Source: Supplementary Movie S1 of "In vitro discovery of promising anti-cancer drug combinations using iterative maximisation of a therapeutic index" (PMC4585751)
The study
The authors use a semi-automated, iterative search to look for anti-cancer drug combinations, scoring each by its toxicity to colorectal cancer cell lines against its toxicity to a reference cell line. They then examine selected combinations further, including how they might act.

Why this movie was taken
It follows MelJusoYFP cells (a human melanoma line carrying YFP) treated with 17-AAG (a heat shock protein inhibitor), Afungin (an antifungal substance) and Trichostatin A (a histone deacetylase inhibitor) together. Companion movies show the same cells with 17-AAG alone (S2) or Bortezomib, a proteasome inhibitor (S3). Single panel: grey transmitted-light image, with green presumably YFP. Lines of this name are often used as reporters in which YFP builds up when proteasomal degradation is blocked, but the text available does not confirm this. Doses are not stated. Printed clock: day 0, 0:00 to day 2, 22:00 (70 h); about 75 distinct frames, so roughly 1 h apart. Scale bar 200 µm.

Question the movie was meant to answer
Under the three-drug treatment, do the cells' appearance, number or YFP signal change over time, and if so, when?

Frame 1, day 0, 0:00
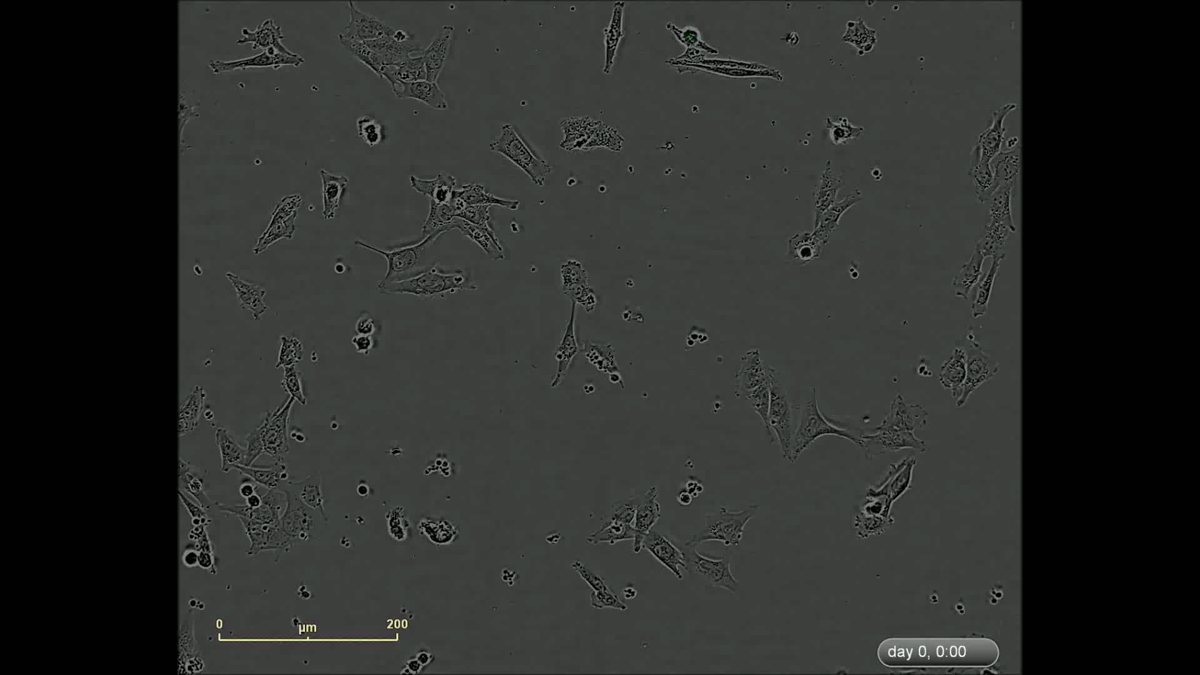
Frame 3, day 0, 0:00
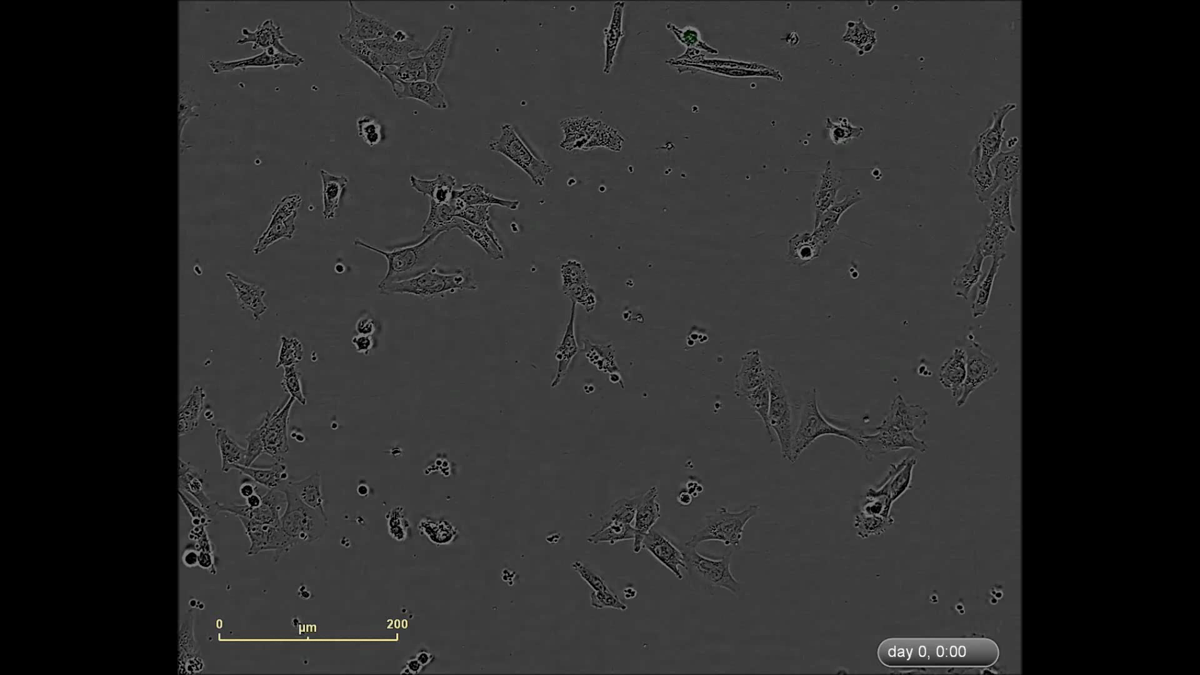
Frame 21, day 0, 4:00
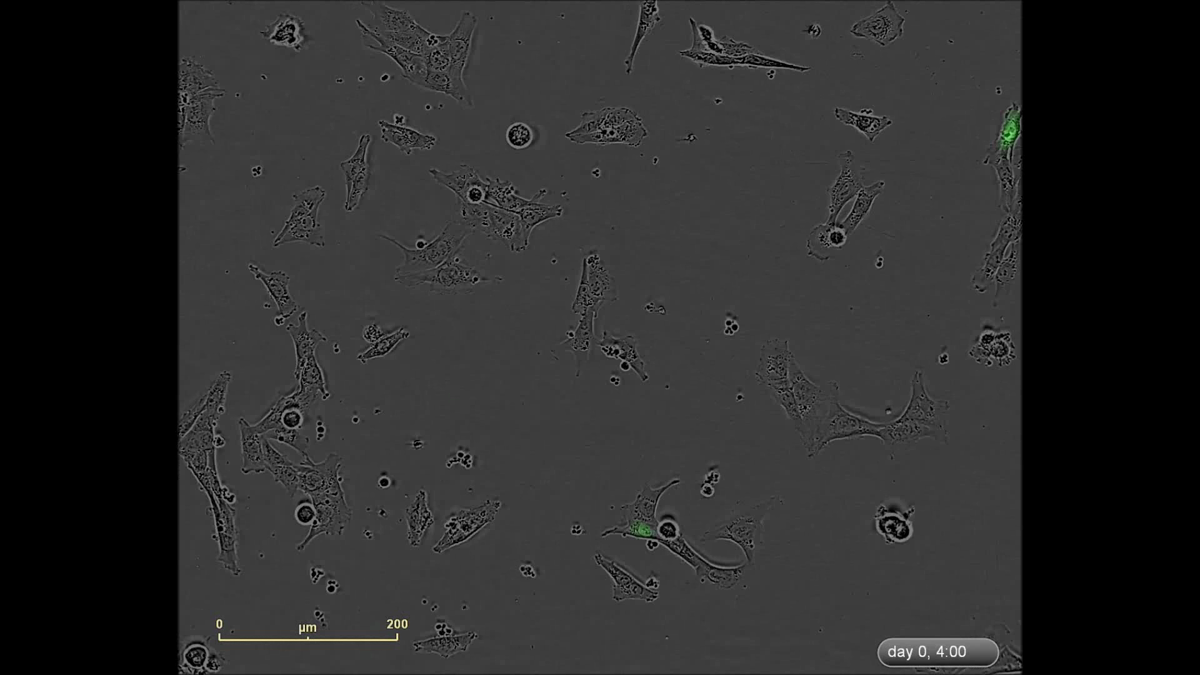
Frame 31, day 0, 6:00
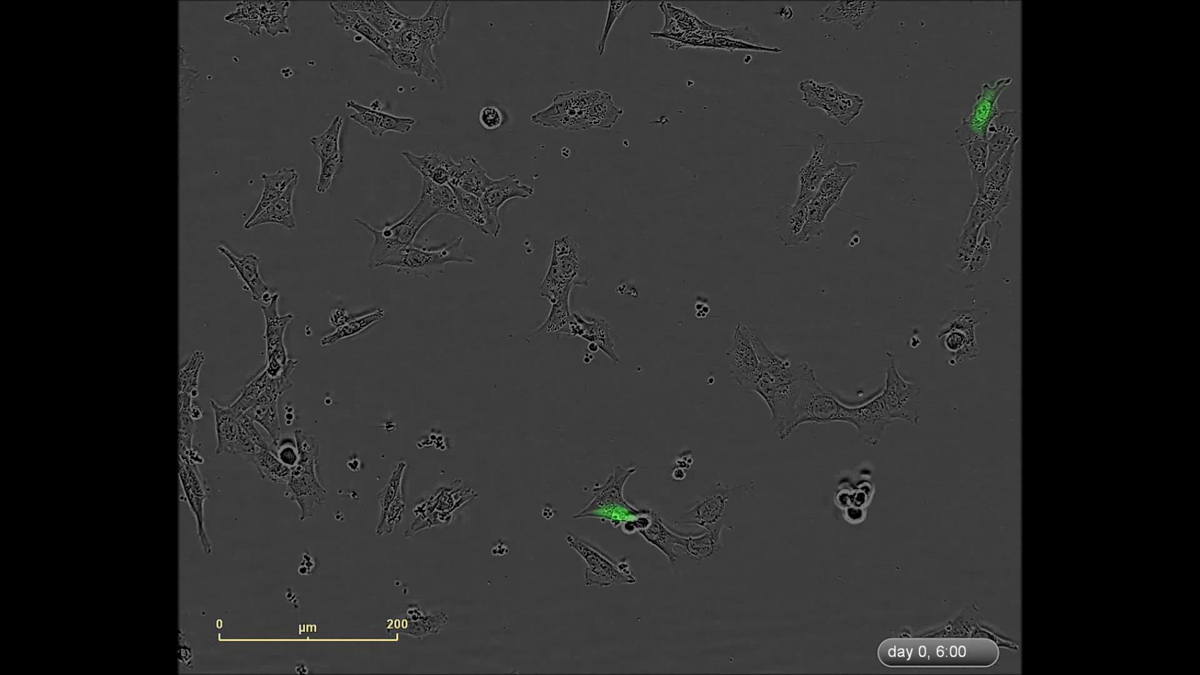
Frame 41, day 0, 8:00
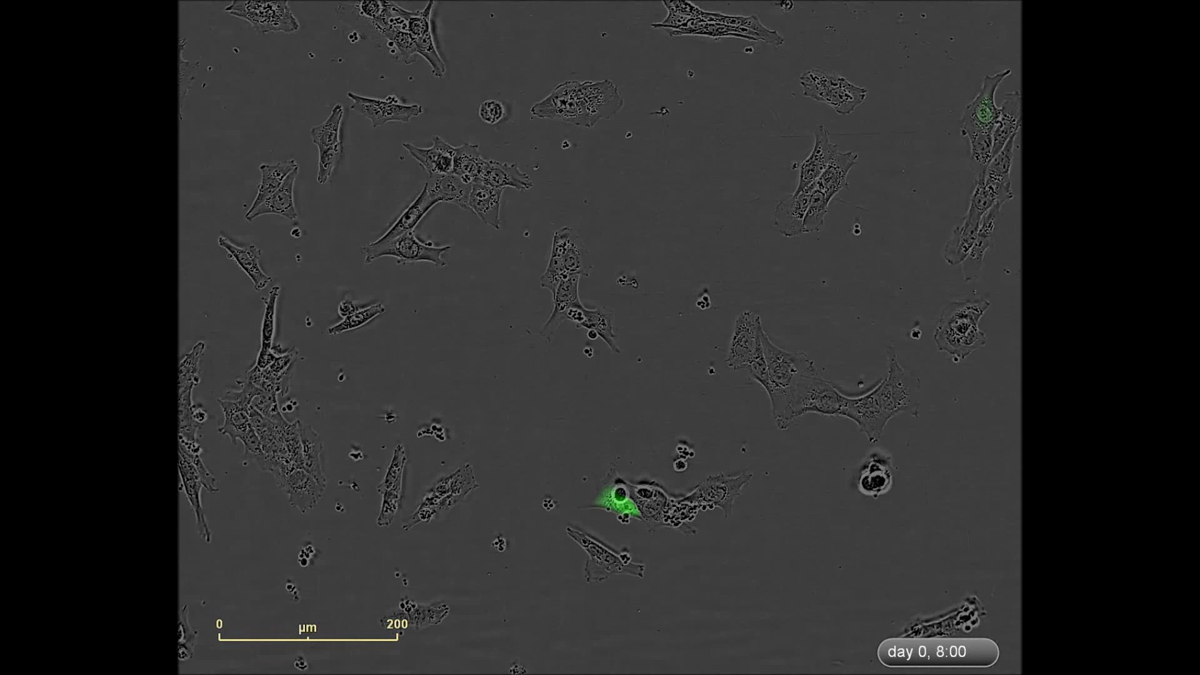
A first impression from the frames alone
Asynchronous YFP pulses rise and then clear within hours in single living cells. Frames: the edge-chain cell is positive from about 2 h and dark by 10 h. The lower-cluster cell is clear from 4 h, bright to 10 h, falls about 25-fold by 12 h and is dark by 14 h, while still spread. Neighbours stay dark. Inference: a 25-fold fall in 2 h would need an effective half-life near 26 min if exponential, too fast for dilution. This suggests a cell-autonomous lapse and recovery of degradation, or a burst of expression that stops while degradation works. A lasting three-drug block would not predict reversal in single cells.

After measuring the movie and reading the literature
Two treated cells briefly glow, then clear
In one movie of melanoma cells given three drugs, two of roughly 65 cells turned green at different times and went dark again within hours while still spread on the dish; why they did so, and whether the drugs caused it, was not tested.

The tests that would name a cause are missing: there is no untreated movie, no Trichostatin-only or Afungin-only movie, no proteasome probe, no constitutive fluorophore and no membrane dye. What follows is an observation in two cells and an inference about them.

In the three-drug movie, 2 of roughly 65 cells show a distinct rise and fall of green. A cell in the chain at the right edge is green at 2 h, brightest at 4-6 h and dark at 10 h. A cell in the lower cluster is barely visible at 2 h, near the display ceiling from 6 to 10 h, faint at 12 h and dark at 14 h. One fades while the other stays bright and the phase image is steady, so lamp, exposure or focus cannot explain it. Both remain flat with a visible nucleus as the signal goes, which argues against leakage without excluding it. A third, dimmer and rounded cell is green at 0-2 h and dark when it appears to divide.

The first reader's numbers need correction. Images are 2 h apart. The 25-fold fall is what the display shows, but brightness is clipped above and zeroed below, so the 26-min half-life is not a measurement. Rapid loss is still plausible: a MelJuSo ubiquitin-G76V-YFP line is undetectable at rest and rapidly degraded. That it is the same line is inferred.

With 17-AAG alone, 0 of roughly 110 cells pulse. This cannot convict the combination, because a split of 2 to 0 would arise by chance about one time in seven. Onsets cluster in the first 4 h, and the third cell is green at the first time point, which leaves a spontaneous or handling-related trigger as likely as a drug. With Bortezomib most cells turn green and stay so until they round. A wide search found no lost signal in 30-45 regions per step up to 16 h, but it is weak where cells are crowded, and one cell there may have lost its signal.

The best reading is a brief excess of reporter synthesis over degradation, followed by clearance. A lapse in degradation and a burst of synthesis fit about equally. Other HDAC inhibitors raise output from a common reporter promoter, but the promoter here is unknown. Loss and recovery of degradation is not shown.

The authors report 'no or very little' fluorescence with the combination, and no figure of theirs plots it (figures). The movie agrees; it adds only that the brightest fluorescence is brief and sits in two cells. It is a real but modest lead, ordinary for a short-lived reporter.

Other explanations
Expression burst with degradation intact, for example promoter activation by Trichostatin A: about 0.3. For: other HDAC inhibitors raise CMV-driven reporter output in prostate cells. Against: only 2 cells respond; promoter of this line not stated; Trichostatin alone not filmed.
Spontaneous or handling-related, not drug-caused (an alternative about trigger, compatible with either mechanism): about 0.5. For: onsets all within 4 h of the start and a third cell already green at 0 h. Against: none in S2, but with 2 of roughly 65 against 0 of roughly 110 the chance of both falling in S1 is about 0.14, so not informative.
Leakage through a damaged membrane: about 0.15. For: both groups contain rounded cells by 14-16 h and no dye was used. Against: the two cells stay flat with a visible nucleus for at least 2-4 h after most of the signal is lost.
Bleaching, exposure, focus or display change: under 0.03. Against: asynchronous falls, flat phase image, persistent S3 signal (same settings assumed). Clipping can sharpen the fall but cannot create it.
Autofluorescence: under 0.05 for the two bright cells; likely for the late dead-clump speckle.
Dilution by division: no division seen in the two cells at 2 h sampling; possible, with loss of rounding, for the mitotic-looking third cell.

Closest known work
Nearest opened: PMC3507821, MelJuSo Ub-G76V-YFP: dark at rest, rapidly degraded, accumulates with MG132 or p97 knock-down. Same cell background and reporter principle; fixed populations and pulse-chase. Left as new: two live single cells that gain and lose signal without a stated proteasome inhibitor.
PMC3263646 (opened): HDAC inhibitors raise CMV-driven reporter output; supports the synthesis rival; other cells, drugs and reporter.
PMC2669153 (opened at search words): slowed clearance upstream of the proteasome raises reporter levels; no pulses.
PMC3812159 (opened at search words): degron kinetics in lysate.
PMC6385231 (abstract opening only): stress-induced protein with half-life under 30 min, degraded by the proteasome; such fast clearance is ordinary.
Benito-Menendez 2005, the source's citation for the line, was not found in the search and not read.

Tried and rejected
Global exposure or focus change, rejected. Repeated file frames (about ten per time point) not treated as independent. First green detector picked up the yellow scale bar and was replaced. S3 automated losses re-tested with a wider search and by eye: no clear pulse, one ambiguous cell. Half-life estimate rejected because of clipping. Drug specificity rejected for small numbers. My earlier statement that the cells are moving is withdrawn: positions include stage shifts, and I did not track motion. Ten literature searches found no report of such pulses in this line; closed papers were not searchable.

